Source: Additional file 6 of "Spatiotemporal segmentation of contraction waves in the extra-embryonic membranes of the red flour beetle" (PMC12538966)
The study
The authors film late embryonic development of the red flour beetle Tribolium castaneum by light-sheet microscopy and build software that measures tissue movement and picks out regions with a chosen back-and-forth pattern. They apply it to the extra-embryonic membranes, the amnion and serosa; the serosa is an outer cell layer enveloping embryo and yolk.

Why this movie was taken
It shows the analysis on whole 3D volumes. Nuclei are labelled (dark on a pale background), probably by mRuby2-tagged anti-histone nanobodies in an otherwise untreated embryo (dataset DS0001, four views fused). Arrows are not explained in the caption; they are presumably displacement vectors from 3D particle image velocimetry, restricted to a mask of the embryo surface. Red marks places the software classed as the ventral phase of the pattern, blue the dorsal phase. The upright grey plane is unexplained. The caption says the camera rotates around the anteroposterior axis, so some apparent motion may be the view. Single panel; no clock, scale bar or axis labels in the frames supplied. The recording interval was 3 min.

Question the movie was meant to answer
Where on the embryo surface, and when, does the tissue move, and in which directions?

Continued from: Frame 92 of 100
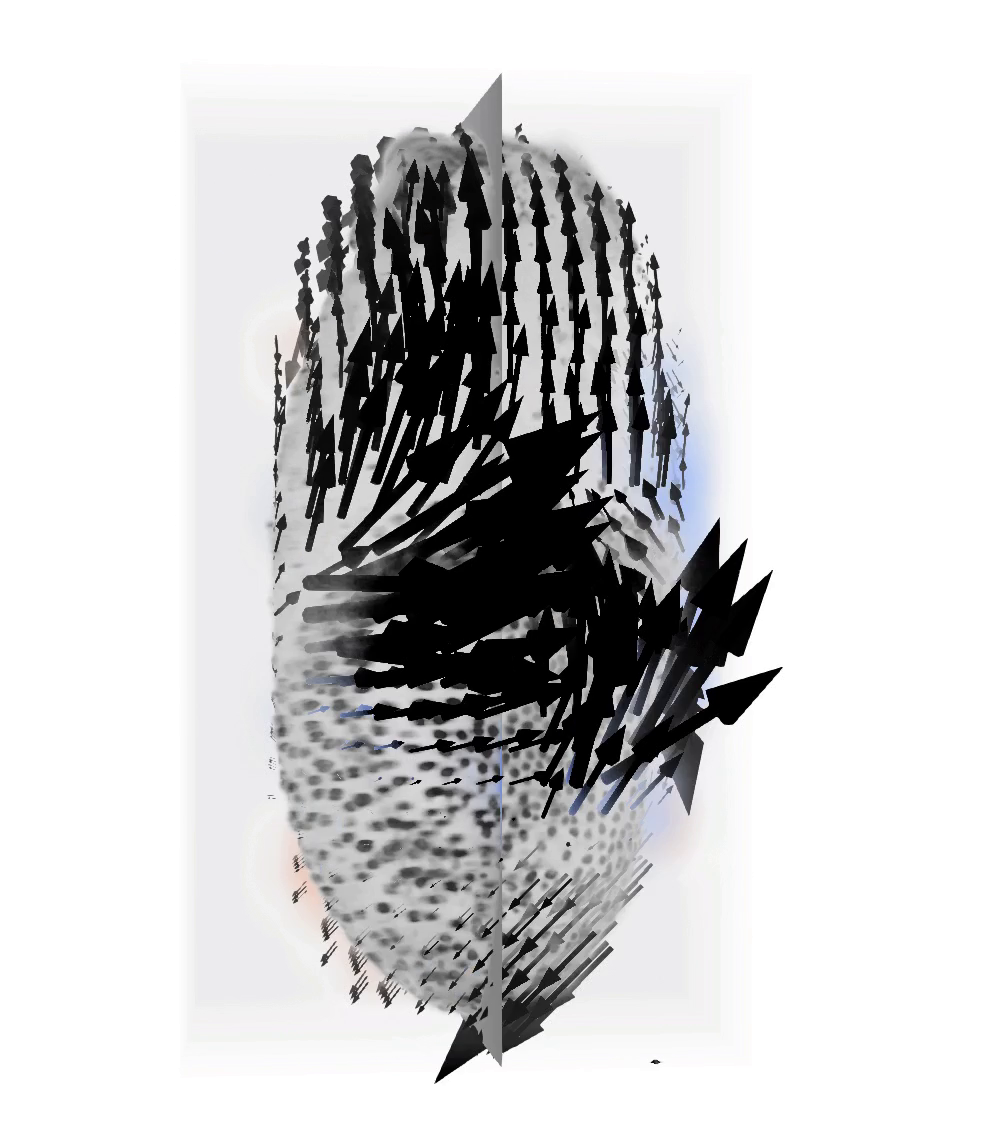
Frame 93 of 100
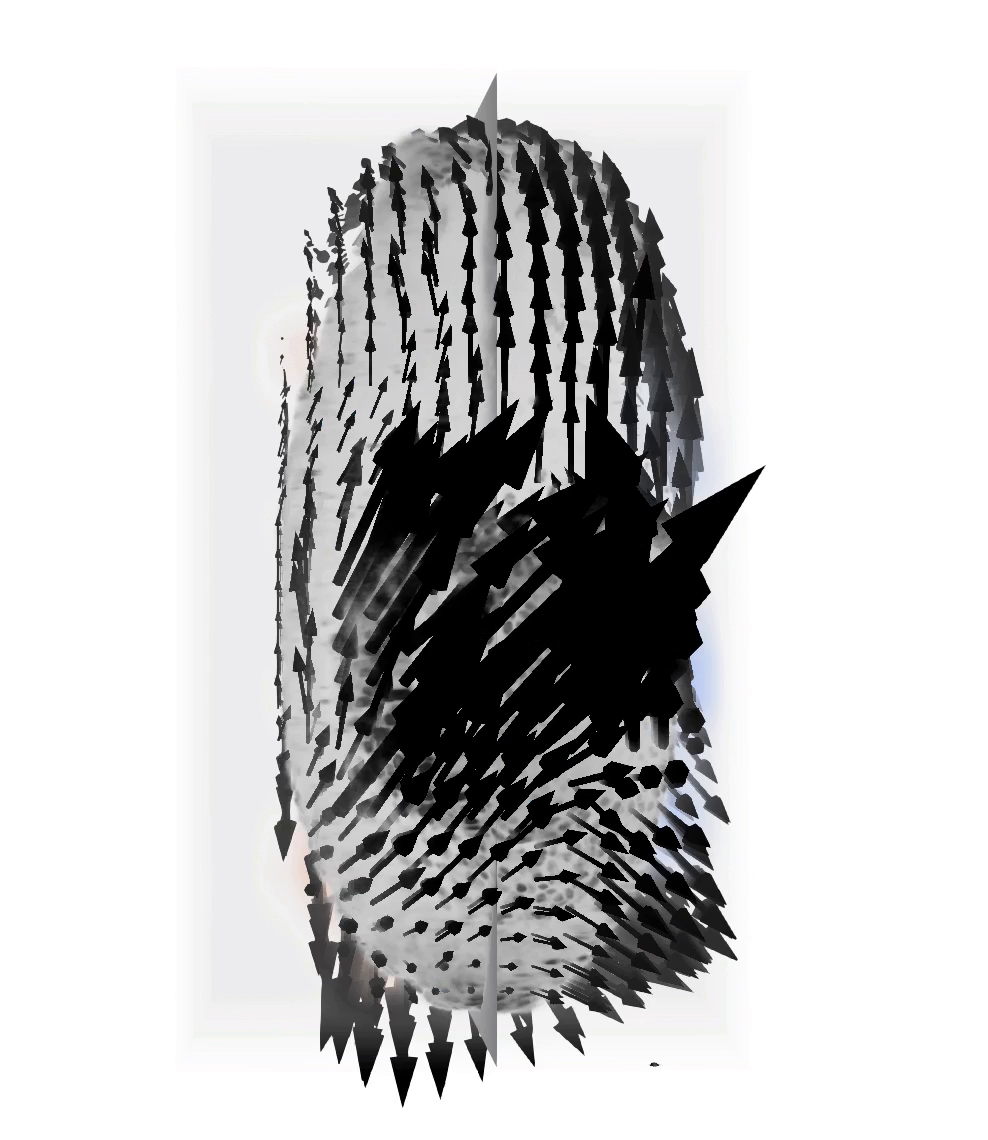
The serosa now appears to be pulling away from the posterior and gathering into a compact patch over the dorsal mid-trunk. One step ago its closely spaced nuclei extended almost to the tail. Now much of the posterior surface is paler and carries fainter, flatter nuclei, while round serosa-like nuclei and a dark, curved border of crowded tissue lie farther headward, partly hidden by arrows. The largest vectors there have turned from mostly circumferential to obliquely headward and dorsal, so the haul has reversed along the body axis. This would fit late loss of posterior attachment, with the contracting sheet recoiling toward its remaining dorsal anchorage.

Anterior tissue still moves headward, and the posterior pole now shows tailward vectors spreading outward, as if the embryo and yolk were re-expanding into both ends of the egg once constraint falls. That opposition argues against simple rotation. The vectors are too long to trust in magnitude, and no infolding is visible. My earlier posterior focus was therefore probably transient rather than the final gathering site.

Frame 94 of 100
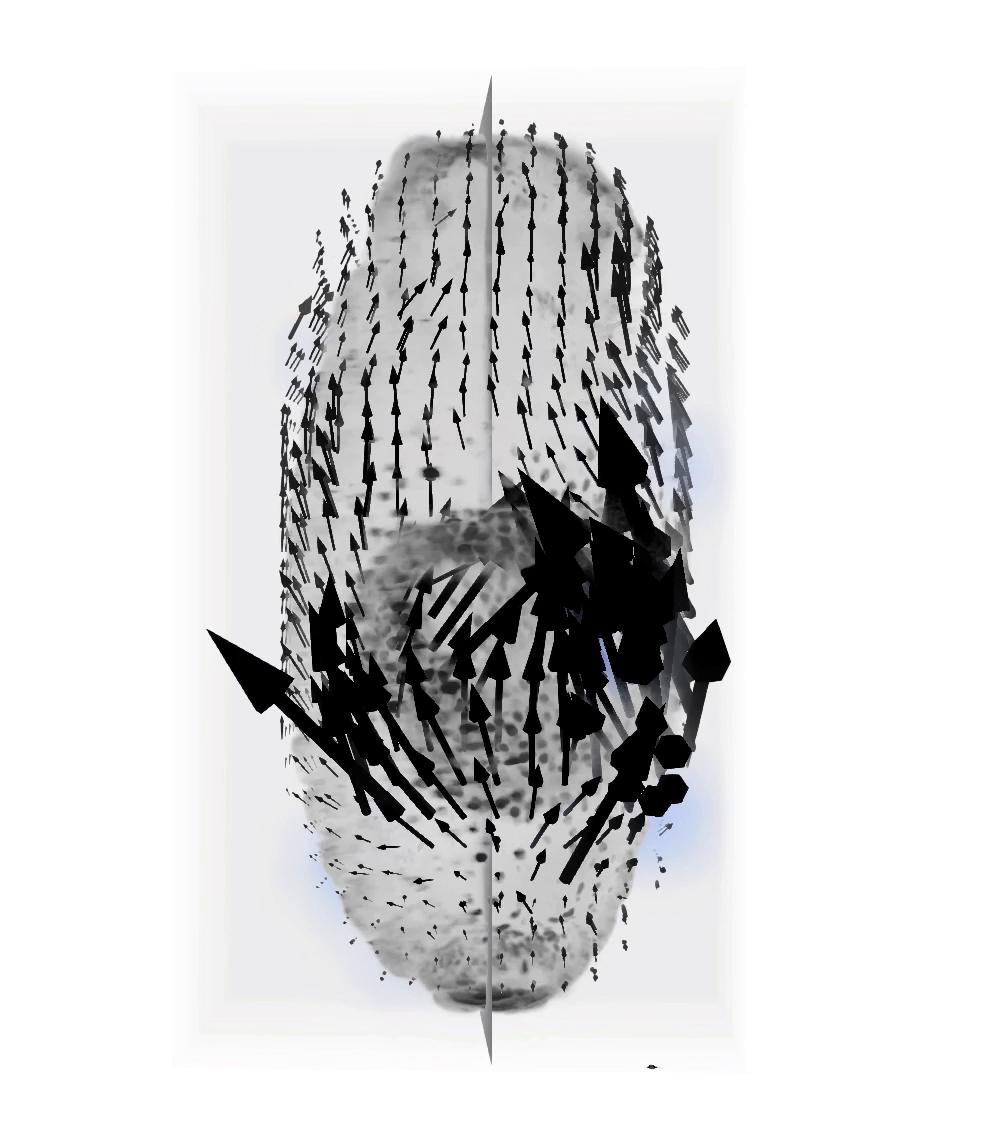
The serosa has now condensed into a discrete oval patch over the mid-trunk, on the back. Its tailward margin has drawn headward by about 70 µm in this step: closely spaced, round nuclei still reached far toward the tail before, whereas that surface now carries only scattered nuclei. Transversely flattened nuclei line this margin, and the densest crowding forms an arc along the headward and one lateral edge, with looser nuclei inside. Shortening from both ends therefore seems to compact the sheet from its rim, an arrangement that in other work precedes its folding into the dorsal organ (PMC3828757). The paler centre alone does not show infolding.

The strongest vectors still run headward through the patch, fanning toward both flanks, so this is not a clean radial convergence and the longest may be mistracked. Anterior tissue moves headward more slowly, and the tail end is nearly still, and narrower now that the crowded sheet has left it. The rebound at both ends is therefore dying away as quickly as it began, as expected once the squeezing edge has cleared the abdomen.

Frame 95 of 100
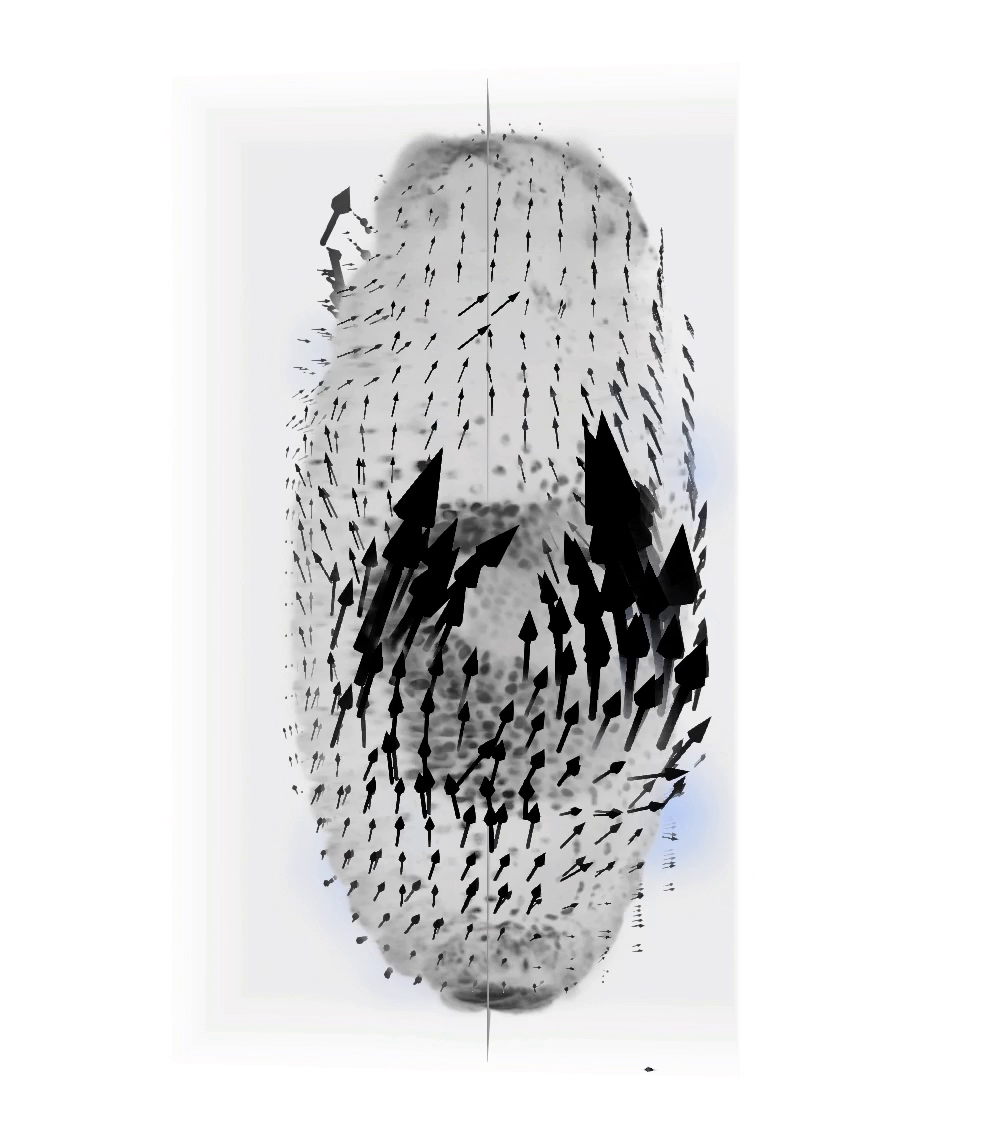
The serosal patch shifts headward almost as a unit, by about 4 µm at its headward margin and 6 µm at its tailward one, so it shortens only slightly along the body axis after the large retreat of its tailward part. Its headward margin has become a sharper, straighter edge. Along that edge a row of distinct nuclei borders a darker, blurred band, as if the rim were thickening or rolling over itself, probably an early step toward the dorsal organ. The pale centre, with smaller, fainter nuclei, stands out against the crowded rim but covers only about half its former area, as the rim draws in around it. It could be a shallow depression or a thinner part of the sheet; infolding is not resolved.

The flank vectors, which fanned outward one step ago, now lean inward on one side and partly on the other, nearer the convergence expected of a contracting sheet. The longest exceed the shift of the nuclei and probably overstate it. Anterior motion has weakened further, so the rebound is fading, but the posterior surface, nearly still before, now follows headward. It is probably being dragged by the patch, although slight whole-egg movement could contribute.

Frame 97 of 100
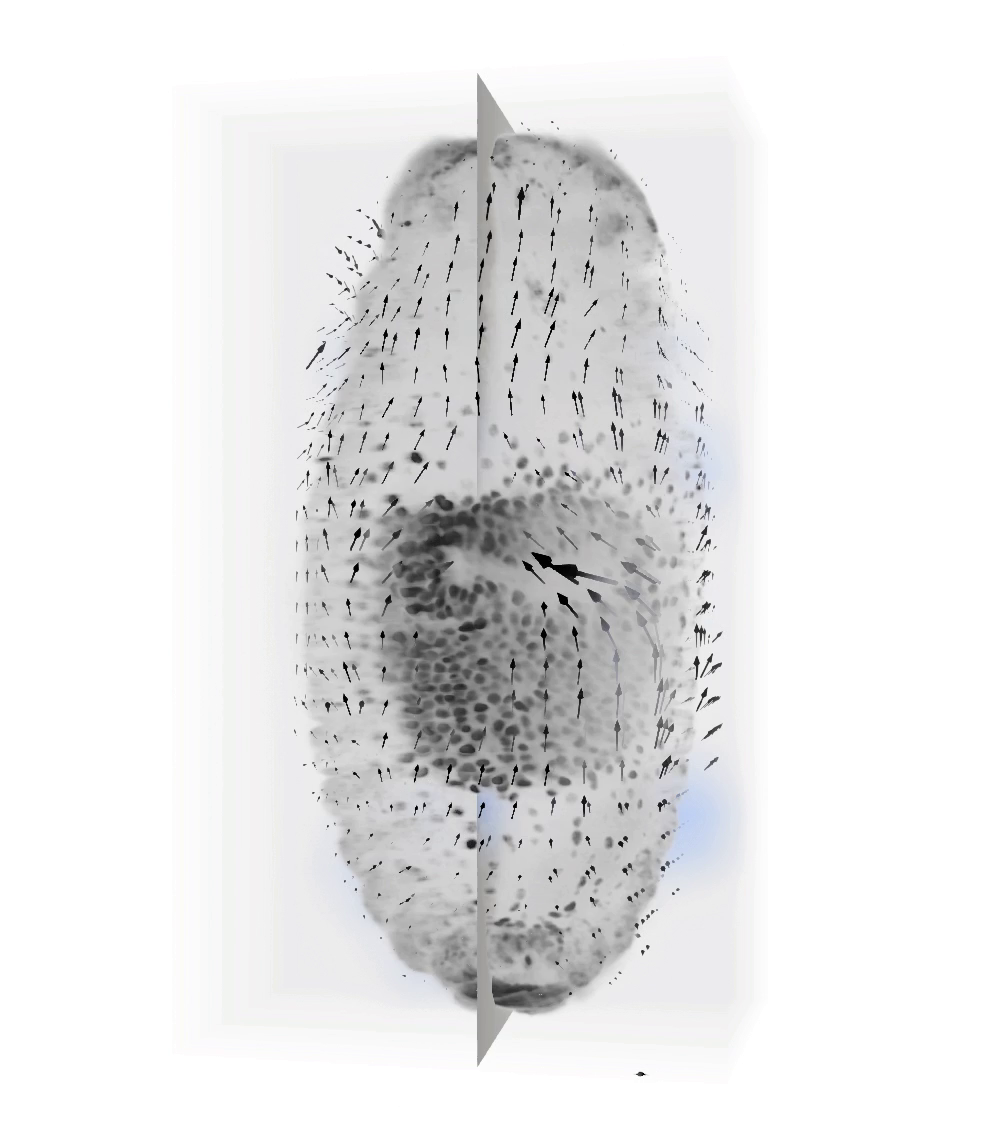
The serosal patch closes over most of its pale centre and then settles, passing from rapid withdrawal to slow compaction. One flank quietens first while the other still drives strongly headward; one step later nearly all strong motion collapses, leaving vectors on the later flank that curve inward toward the remaining pale streak. Nuclei tailward of the centre, transversely flattened one step before, have moved headward over most of it and look rounder, as if axial compression has eased. Camera turn may exaggerate this.

Both margins drift headward, by about 6 µm in front and 10 µm behind, so the patch shortens only slightly; its tailward margin is now straight and crowded. Dense nuclei still curve around the residual pale area, which favours a shallow, closing depression over a lasting thin region. That would fit early dorsal organ formation, but nuclei alone do not show infolding. Tissue ahead keeps drifting headward, so the anterior rebound has not ended, although slight whole-egg movement could contribute.

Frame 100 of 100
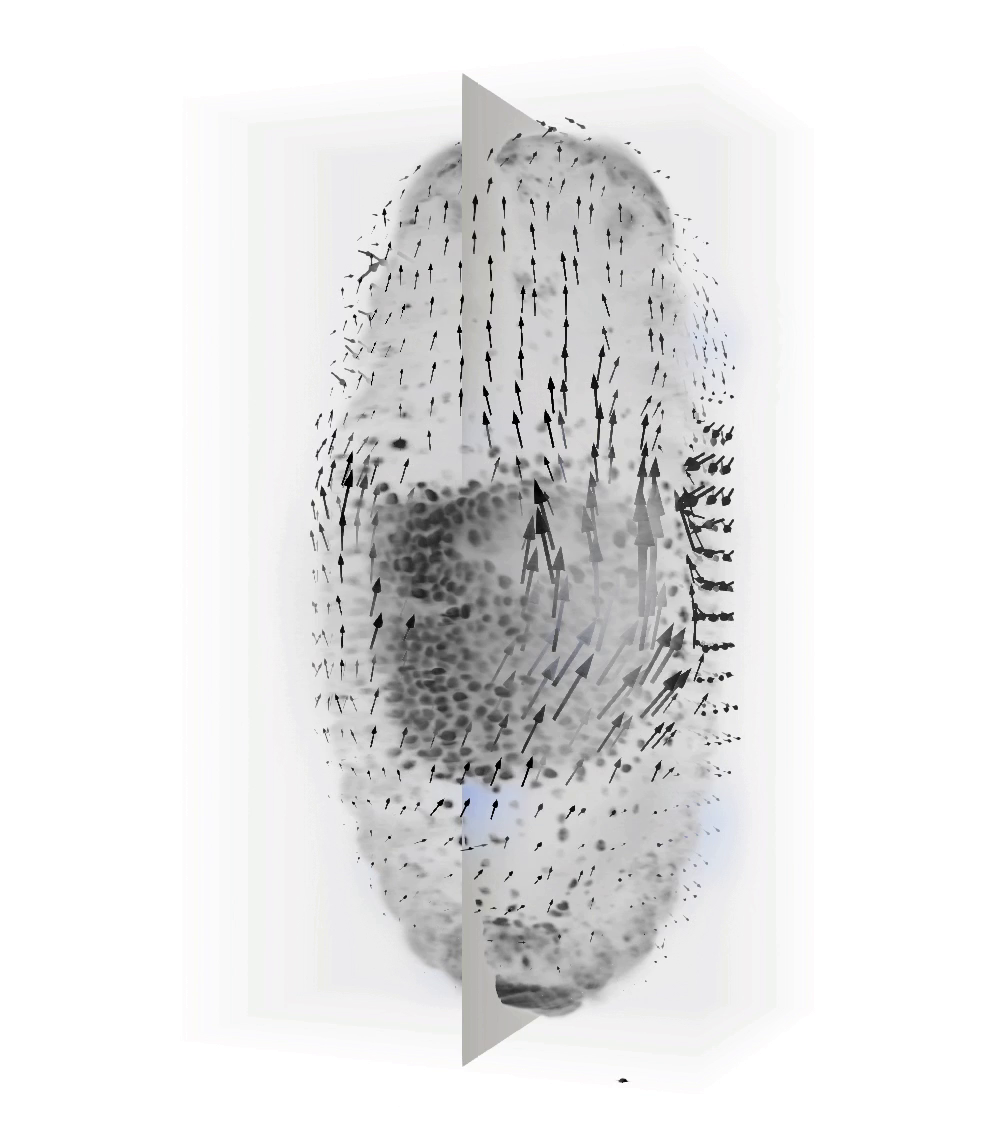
The serosal patch, probably the forming dorsal organ, keeps settling: its nuclei creep headward by only about 1 to 3 µm per step, with little change in outline or spacing. At first, vectors on one lateral side still lean toward the remnant of the pale centre while much of the trunk is quiet. One step later, that side and the adjoining flank carry long headward vectors, oblique near the tailward margin, and tissue ahead also drifts headward. The nuclei do not shift that far, so these vectors overstate the movement. Any real component would be sideways shear or a shift of the whole back rather than radial closure, and could come from uneven serosal contraction or from the embryo moving beneath.

In the last step, nuclei and vectors look essentially unchanged apart from camera turn, so it may repeat the same sample and a sustained stroke cannot be inferred.

Only a small pale notch remains within an arc of crowded nuclei, so the centre has nearly closed. The movie ends with a compacted serosa on an uncovered trunk, without resolved infolding.

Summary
The serosa and underlying amnion form a connected envelope, so local force can move distant tissue. With one 3-min sample per frame, which the clock of a companion movie of this embryo confirms, the envelope oscillated for about 4 h before it opened. Fast ventral strokes, strongest posteriorly and about 5–10 µm per step, alternated with slower dorsal returns, probably active pull followed by elastic recoil. Six strokes peak near frames 27, 44, 54, 66, 75 and 82 (78–243 min), spaced first by about 50 min and then by 20–36 min.

From frame 69 (204 min) the anterior sheet was hauled dorsally and tailward in steps, and the front of the embryo was drawn back about 37 µm by frame 82 while nuclei still capped the head. The first sign of opening, at the anterior-ventral tip, comes at frame 83 (246 min), with a violent haul; by frame 84 the head had sprung back about 26 µm, and by frame 85 it was bare. The serosa then converged on the dorsal posterior, its edge retreating about 9–17 µm per step over the back, until frames 92–94 (273–279 min), when its posterior part cleared the abdomen and drew about 70 µm headward. It ended as a crowded dorsal mid-trunk patch, probably the forming dorsal organ. Frames 1 and 100 share nearly the same view, so this compaction is not a camera effect. Infolding was not resolved.

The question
Largely answered for the visible surface. Before withdrawal, motion is chiefly circumferential at mid-trunk and oblique posteriorly: ventral or ventral-tailward strokes, then dorsal or headward returns. Both flanks converge on the belly and later recede, which whole-egg rotation cannot produce. From frame 69 the anterior sheet moves dorsally and tailward; at frames 84–91 motion converges on the dorsal posterior; at frames 92–94 the back moves headward while the belly and tail briefly move tailward (8–14 µm on the belly), as if a squeeze were released. After frame 94 the patch only creeps headward. Small whole-egg shifts and overlong vectors during and after withdrawal limit the answer. The phase labels suit the oscillation; during withdrawal they partly reflect converging tissue or fall outside it. The authors' caption for a related analysis counts four waves before rupture and one after, so they may place rupture near the first anterior haul; the nuclei show the head covered until frame 82, but cannot exclude an earlier tear in the amnion. The movie does not show what generates the force.

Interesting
1. Mid-trunk moves before the posterior, by about one or two samples (3–6 min), in the cycles from frame 42 to 82 on one flank; the other flank shows less delay. The authors describe waves starting anterodorsally. Delayed mechanical spread, or a wave of embryonic muscle activity beneath, could explain this. I am fairly sure of the lag, not the cause. Faster imaging of membranes and muscles, with muscle paralysis or local laser cuts, would separate them.

2. Anterior surges come with or just after the posterior's switch from ventral to dorsal phase (two samples later at frame 69, together at frames 75–76 and 83). The oscillation may help load or rupture the membranes, or one serosal contraction may drive both. Only three cycles in one embryo show this. Comparing rupture timing across embryos, with strokes suppressed or early cuts made, would test it.

3. The final patch first has a pale centre inside a crowded rim, which nearly closes within about 12 min (from about 3,600 µm² at frame 94 to under 100 µm² at frame 98) while the patch outline shrinks only about 10%. The rim may be rolling inward over a depression, or nuclei may simply crowd into a thin region. The closing is clear, its mechanism is not. Membrane and myosin markers in optical cross-sections, imaged for longer, would show whether it folds inward.

